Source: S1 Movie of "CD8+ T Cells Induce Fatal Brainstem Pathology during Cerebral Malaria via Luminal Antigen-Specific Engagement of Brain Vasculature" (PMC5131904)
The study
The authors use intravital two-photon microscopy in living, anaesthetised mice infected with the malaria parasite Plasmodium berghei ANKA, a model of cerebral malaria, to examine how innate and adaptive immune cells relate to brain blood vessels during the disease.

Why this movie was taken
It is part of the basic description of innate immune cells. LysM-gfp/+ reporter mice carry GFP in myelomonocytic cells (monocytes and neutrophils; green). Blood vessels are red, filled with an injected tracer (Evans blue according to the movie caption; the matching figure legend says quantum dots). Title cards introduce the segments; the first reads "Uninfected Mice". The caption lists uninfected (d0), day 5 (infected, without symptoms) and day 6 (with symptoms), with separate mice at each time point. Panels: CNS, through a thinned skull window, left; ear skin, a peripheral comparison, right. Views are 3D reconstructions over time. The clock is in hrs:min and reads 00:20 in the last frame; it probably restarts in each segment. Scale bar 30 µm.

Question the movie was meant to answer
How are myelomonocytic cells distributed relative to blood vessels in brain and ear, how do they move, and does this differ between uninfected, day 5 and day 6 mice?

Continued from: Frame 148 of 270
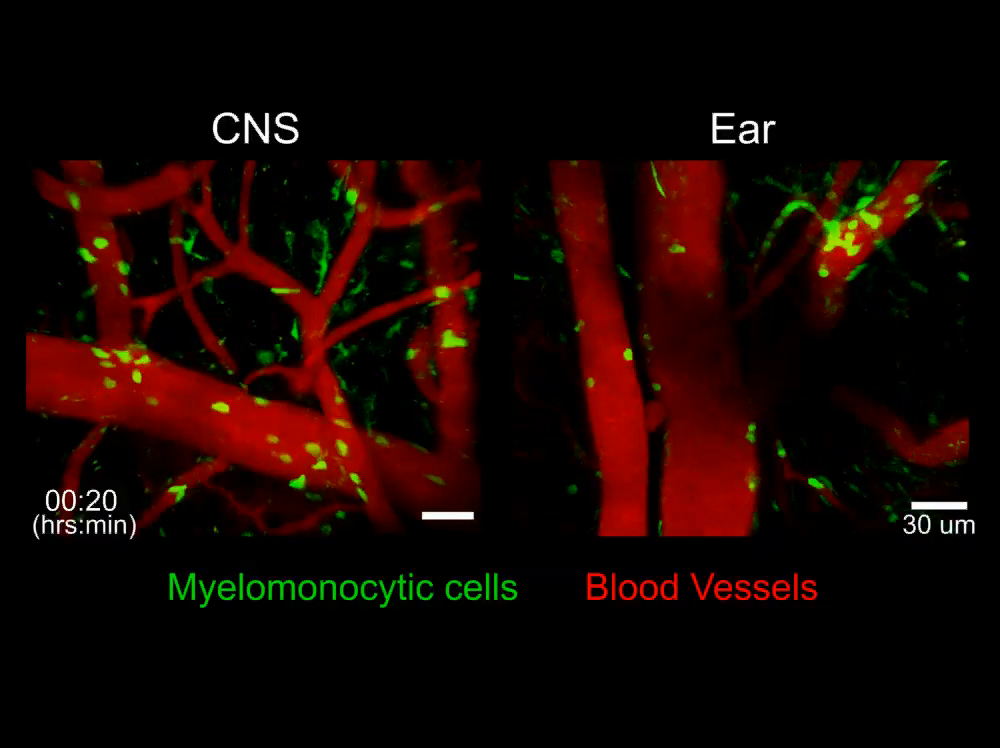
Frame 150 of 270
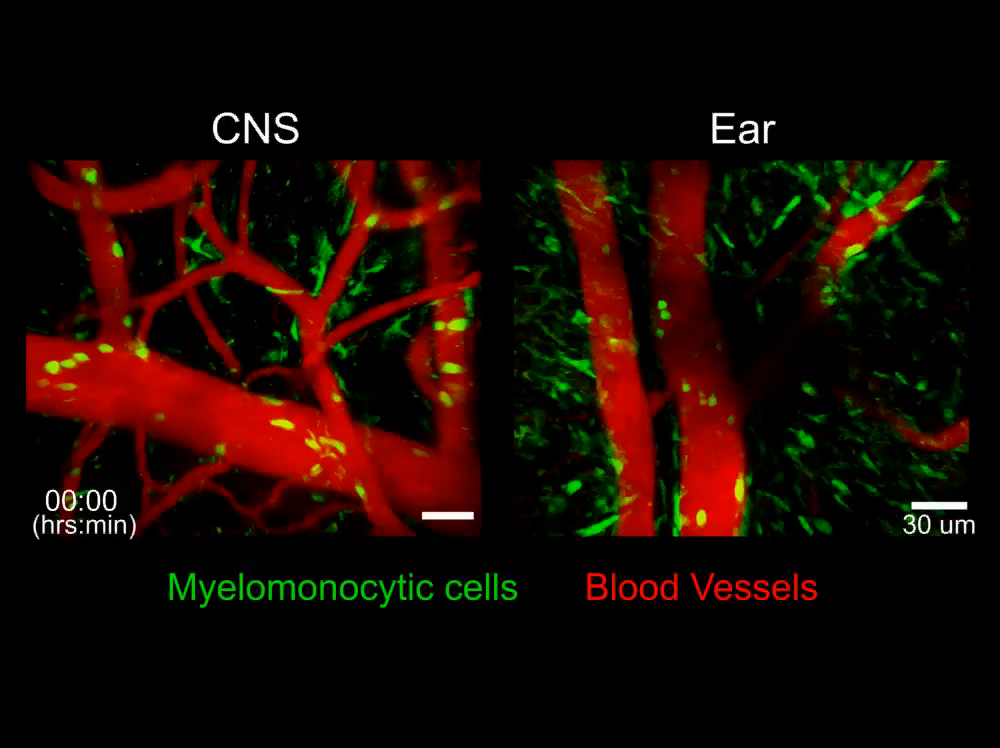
No new biological time has passed: the clock returns to 00:00 and the day 5 segment replays, so the brain cells have not dispersed and the ear's dermal cells have not suddenly been recruited.

Comparing end with start shows that brain venules keep a similar number of cells while the cells themselves move on. The group near one end of the trunk is gone after twenty minutes and another occupies the side-vessel junction, to which crawling cells came along the wall. Locally activated endothelium or slower flow at the junction probably makes them linger. The count on the trunk barely changes, so redistribution is better supported than accumulation. A thin cell lies at almost the same site on the smaller vessel at both times, but these are two cells: the first left along its track and the second arrived from behind. The branched cells between vessels and the fine branched processes on the trunk stay put, probably as resident macrophages.

In the ear, the central vessel is about 35 µm wide at the start and 50 µm at the end. Venular dilation is possible, but the focus drift makes this uncertain, and may also exaggerate the gathering of rounded cells.

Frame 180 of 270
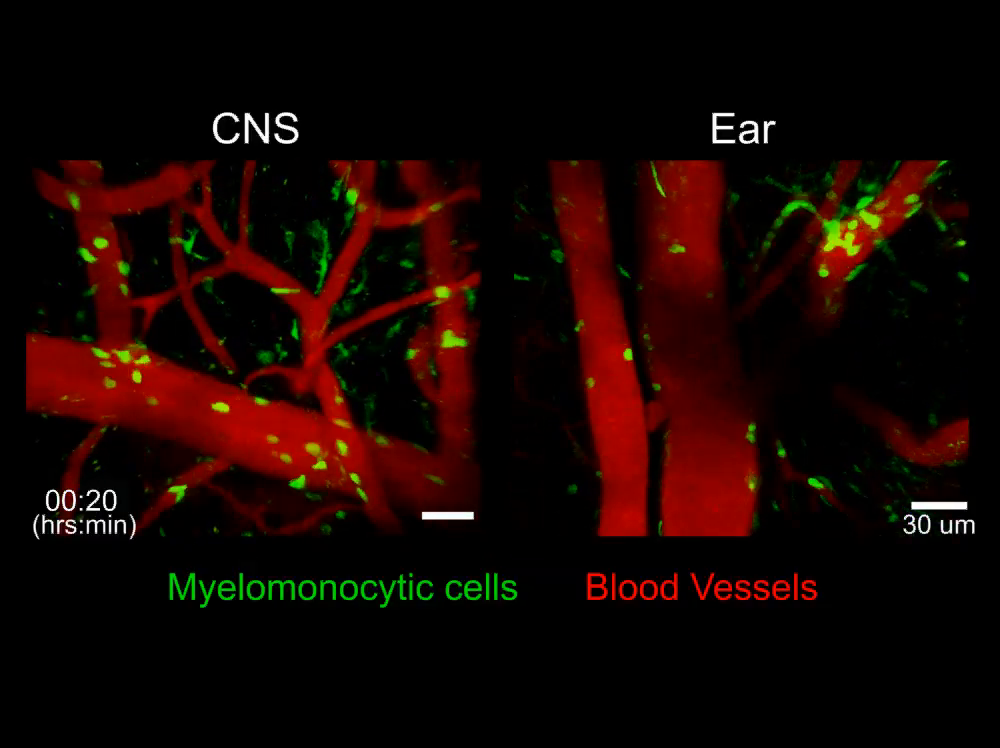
In the infected but symptom-free brain, the replay strengthens the case for a crawling population on venules, with no steady build-up. Most of the GFP-positive cells on vessels shift appreciably every two minutes. Compact cells leave the end of the trunk and collect at the side-vessel junction by 00:20, while others already past it continue along the wall in single file, mostly in one direction. Whether that is downstream cannot be told, since flow is not shown. Branched cells between vessels hold their places, so drift does not explain the movement.

The thin cells repeat their shared course. Each is about 20–25 µm long and 4–5 µm wide, as a cell squeezed into a narrow channel would be, and keeps that shape both over vessels and in the gaps between them. With no tracer visible along the gaps, an unfilled capillary or an extravascular track fits equally well.

In the ear, the central vessel widens gradually as dermal cells fade, and its cells shift from its face to its edges. Focus sinking from the upper wall toward the mid-plane explains all three better than dilation, and implies these cells sit at the wall. The neighbouring venule still gains rounded cells, most clearly from 00:16, so adhesion there remains plausible.

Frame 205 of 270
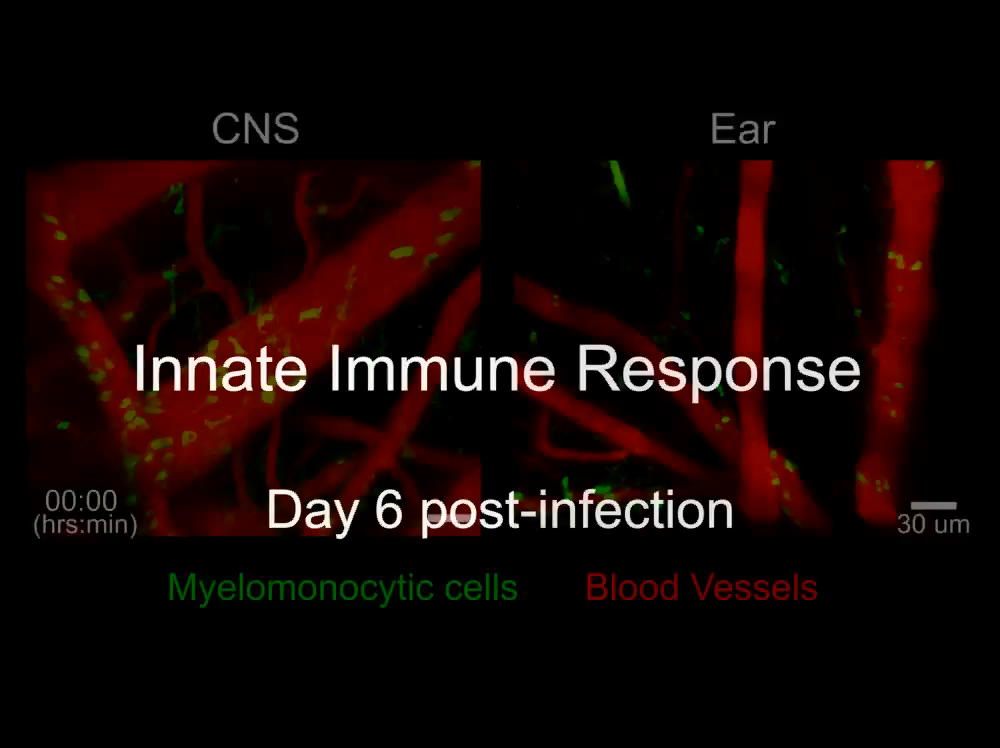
In the symptomatic mouse, myelomonocytic cells line the brain's presumed venules more densely and continuously than in the day 5 field, where they gathered in patches. Dozens of compact or slightly elongated GFP-positive cells lie along a side vessel, crowd its junction with the broad trunk and continue along the trunk. Nearby narrower, branching vessels are almost bare, so the cells are selecting particular vessels rather than simply being more common in blood. Activated venular endothelium, displaying more adhesion molecules, probably captures them, and slower flow at the junction may help. Because this is a different animal, the increase is not recruitment seen happening.

In the ear, cells also dot two vessels, while the straight vessel between them carries almost none, suggesting venules beside an arteriole. Adhesion is therefore not unique to brain, though it looks sparser here. A faint tracer haze beside the brain side vessel could be leak or out-of-focus vessels. The clock reads 00:00 and the title is still fading, so movement cannot yet be judged.

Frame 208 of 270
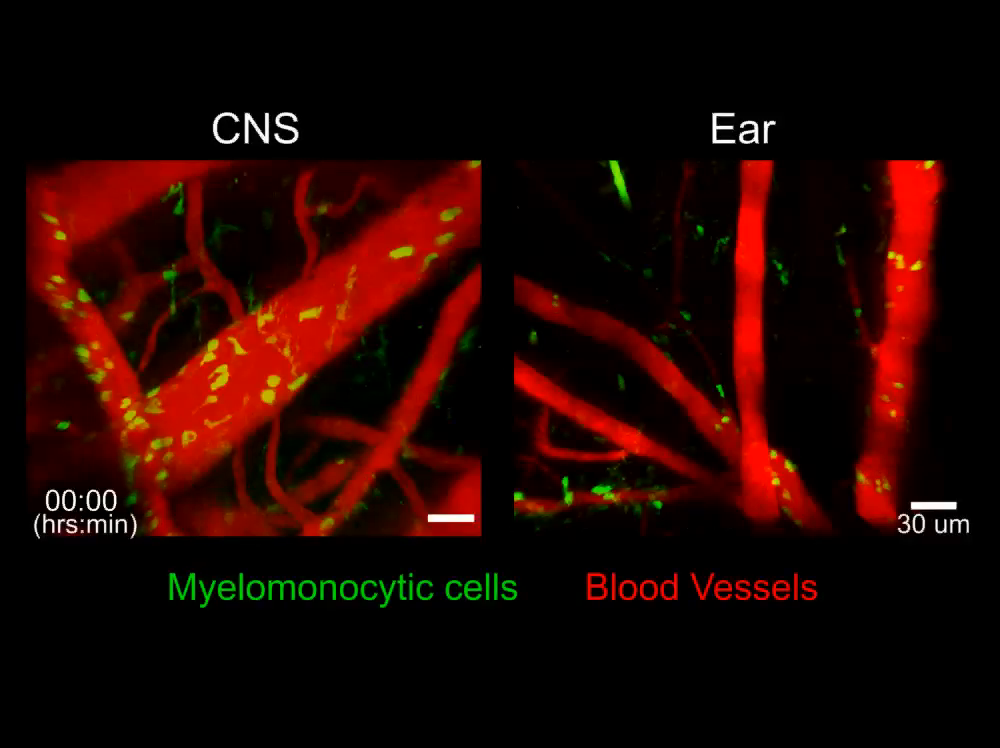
The system has not changed: the clock still reads 00:00 and every myelomonocytic cell holds its place as the title clears, so the added cells are not recruits.

The full view shows mixed populations on the symptomatic brain's presumed venule. Compact cells, mostly 10–15 µm long, fill the side-vessel junction and spread along the trunk, as leukocytes held by activated endothelium would. Some are irregular or blunt-ended, suggesting spreading or crawling, and one is a ring around a GFP-poor centre, possibly a large vacuole holding ingested material. Thin, branched cells run across the trunk rather than along it, so they are probably perivascular or meningeal macrophages on its outer wall. Similar dim cells lie between vessels.

Tracer drops off cleanly along most of the trunk, and blurred vessels better explain the haze beside the side vessel, though slow leak remains possible. In the ear, cells also cluster along a small vessel, so myeloid association is wider than the two vessels I named. Movement must show which cells are adherent.

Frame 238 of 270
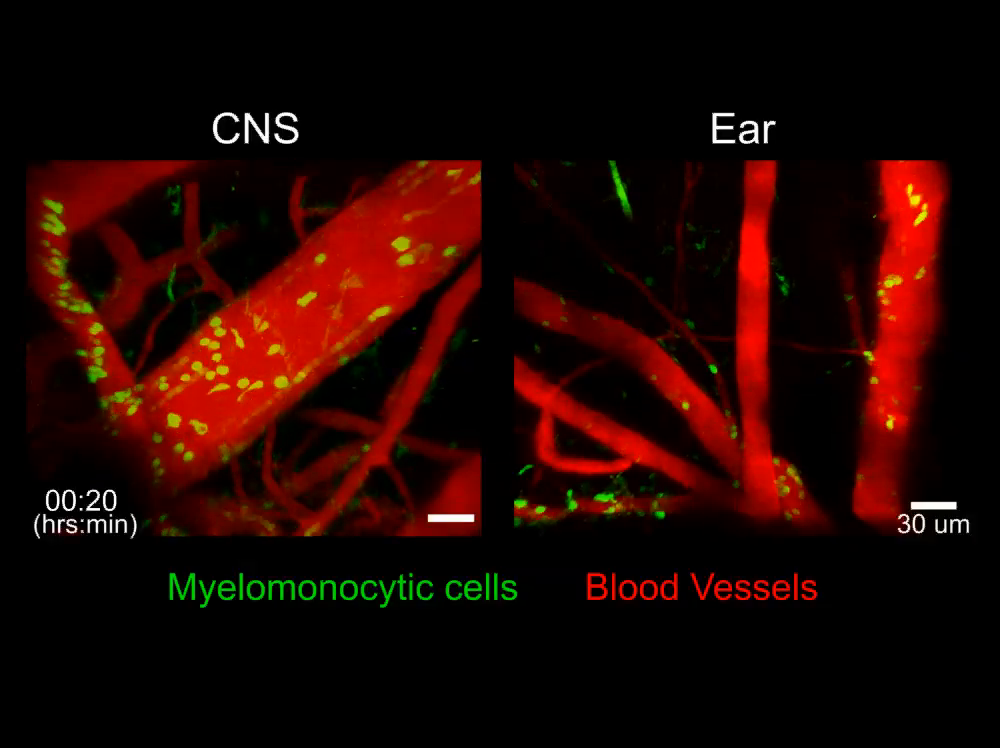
In the symptomatic brain, the venule wall gains compact myelomonocytic cells over twenty minutes, on top of a fixed set. The gain is clearest on the side vessel, where the GFP-positive area roughly doubles and cells fill the far stretch. On the half of the trunk nearest the junction, round cells multiply, but partly as irregular, touching cells separate, so the net rise there is modest. Dotted rows parallel to the trunk appear once at 00:04, return from 00:10, are densest at 00:14–00:16 and thin out by 00:20. Each row is probably one or a few rolling cells caught repeatedly as the volume was scanned, so individual cells may be overcounted there. In other work on this infection, rolling monocytes slow from about 23 to 6 µm/s as neurological signs appear [PMC4102563]; either speed would carry a cell across the field between time points. Activated endothelium probably slows many cells and arrests some of them.

Branched cells across the trunk stay put, as do the ring-shaped, block-shaped and club-shaped ones, so those irregular shapes more likely mark perivascular residents or firmly held cells than the crawlers I suggested. No cell clearly exits, and the tracer haze outside vessels fades rather than grows.

In the ear, venular cells fluctuate and end modestly more numerous, while the straight presumed arteriole stays bare.

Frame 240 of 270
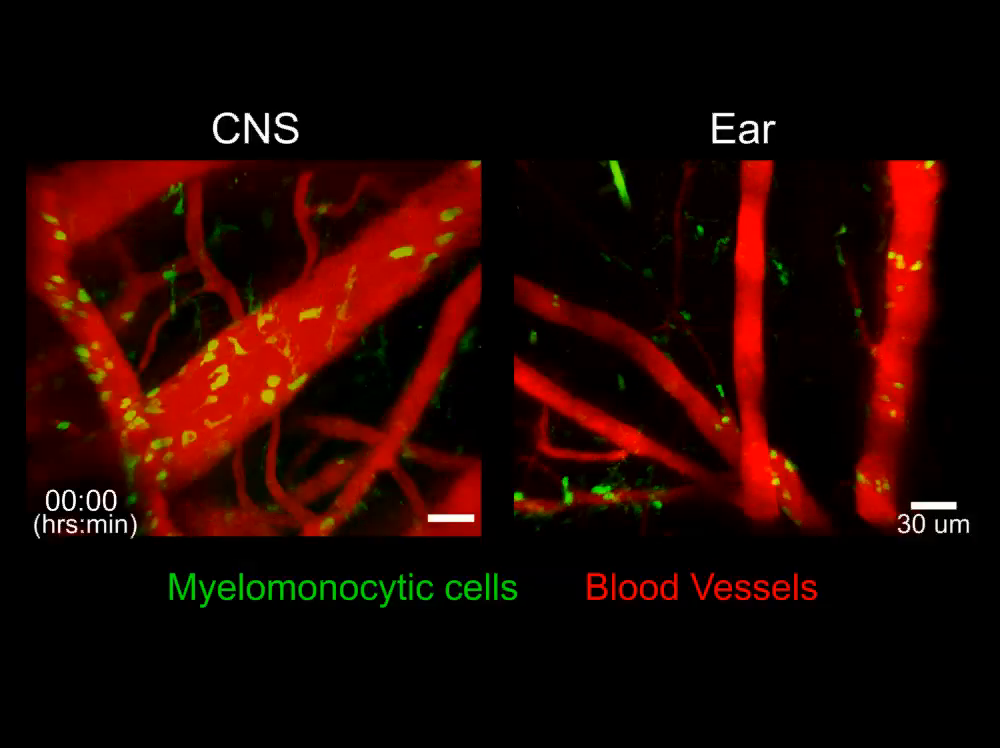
No new biological time has passed: the clock returns to 00:00 and the day 6 segment replays, so the brain venule has not shed its cells.

Comparing end with start supports a net gain of adherent myelomonocytic cells among stable neighbours, most plainly along the side vessel. The ring-, block- and club-shaped cells keep nearly the same spacing at both times, while on the trunk near the junction round cells appear where fewer, more irregular cells lay at the start. Activated endothelium is probably capturing cells there, although irregular cells rounding up, or tight groups separating, could account for much of the trunk's increase.

Focus also changes. Much of the trunk is about 50–60 µm wide at the start and 75 µm at the end, while the branched cells on and beside it lose detail. Venular dilation is possible, but focus sinking toward the trunk's mid-plane explains both, and may exaggerate the gain. In the ear, the venular increase remains modest and the presumed arteriole stays bare.

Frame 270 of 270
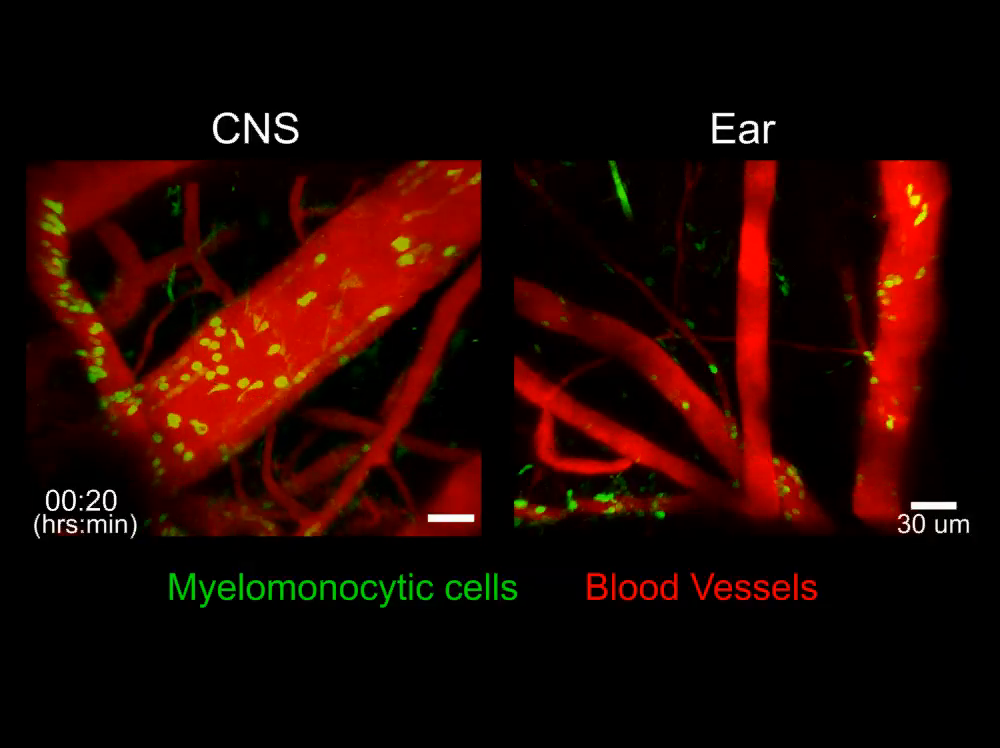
On symptomatic day 6, the replay shows the brain venule both rolling and holding myelomonocytic cells. Axial rows become frequent from 00:10, peak at 00:14–00:16, then fade to a single long row by 00:20 while the trunk stays wide. Focus drift alone therefore does not explain them, and a passing wave of rolling cells fits better. Elongated, touching cells near the side-vessel junction are replaced in steps by separate round ones, so some of the gain is probably rearrangement, though the round cells outnumber those they replace. The ring- and club-shaped cells stay put. The block-shaped cell becomes oval in place, suggesting an adherent leukocyte more than a fixed resident.

The ear venule also gains cells, partly beside a small branch, while the presumed arteriole stays bare.

Across these single fields, brain venules go from sparse, mostly fixed cells with one crawler, through crawling clusters, to dense adhesion in which cells hold their places more than on day 5 while others roll past. Increasingly activated endothelium would explain this. No exit or new leak is visible; whether adhesion slows flow or injures the wall remains unmeasured.

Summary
GFP-positive myelomonocytic cells, mainly neutrophils and monocytes, travel in blood but can stop at the vessel wall when endothelium displays adhesion molecules. Each segment follows a different mouse for twenty minutes. In the uninfected brain (frames 27–90), sparse cells on or against vessels mostly kept their places, but one crawled about 55 µm around a branch and elongated cells passed through a capillary. Ear venules gained and lost cells, and several cells moved along capillaries. On day 5, before symptoms (frames 117–180), compact cells crawled along the presumed pial venule at 4–5 µm/min and gathered at a side-vessel junction by 00:20, with no clear rise in number. On day 6, with symptoms (frames 205–270), cells already lined the venules densely at 00:00. Rows of probable rolling cells peaked at 00:14–00:16, and the side vessel gained most cells, although focus drift and rearrangement may exaggerate the gain on the trunk. Narrower vessels stayed nearly bare. Progressive endothelial activation probably explains the sequence, but activation was not imaged. I saw no clear exit from vessels and no growing tracer leak.

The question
The movie answers this partly. In these fields, brain cells go from sparse and mostly fixed (frames 58, 90), through crawling venular groups on day 5 (118, 148, 180), to dense, more firmly held cells with probable rolling on day 6 (208, 238, 270). The ear shows venular cells at every stage, including turnover in uninfected mice and a modest rise on day 6, so adhesion is not brain-specific; the day 6 brain simply looks denser. Single fields from separate mice, differing vessels and focus drift prevent firm comparison. Volumes come every two minutes and the odd-minute frames blend neighbours, so crawling can be measured but rolling cannot. GFP cannot separate monocytes from neutrophils; antibody labelling in another study of this infection identified the adherent cells as Ly6C-high monocytes [PMC4102563]. Projections cannot always place cells inside the wall.

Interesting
1. Cells favour side-vessel junctions in both infected brains (frames 148, 205, 270). On day 5 they crawl in along the trunk and linger, while others move on. Low shear or locally activated endothelium could create such sites. I am fairly sure of the pattern, less of the cause. Map crawling speed against flow velocity and VCAM-1, ICAM-1 and P-selectin labelling, then block each molecule.

2. Axial rows come and go within minutes on day 6 (frames 238, 270), suggesting waves of rolling, perhaps from changing flow or cell release upstream. I am fairly confident they are moving cells caught repeatedly during scanning, but not of their cause. Video-rate imaging with flow measurement would test this.

3. On day 5, two thin cells follow one curved track minutes apart at 7–8 µm/min, across vessels and tracer-free gaps (frame 148, replayed by frame 180). The shared path is clear; its nature is not. A capillary cut off from plasma flow would mean monocytes or neutrophils entering poorly perfused vessels; a meningeal track would mean cells moving outside blood. Label endothelium and lymphatics, and view the track in depth.

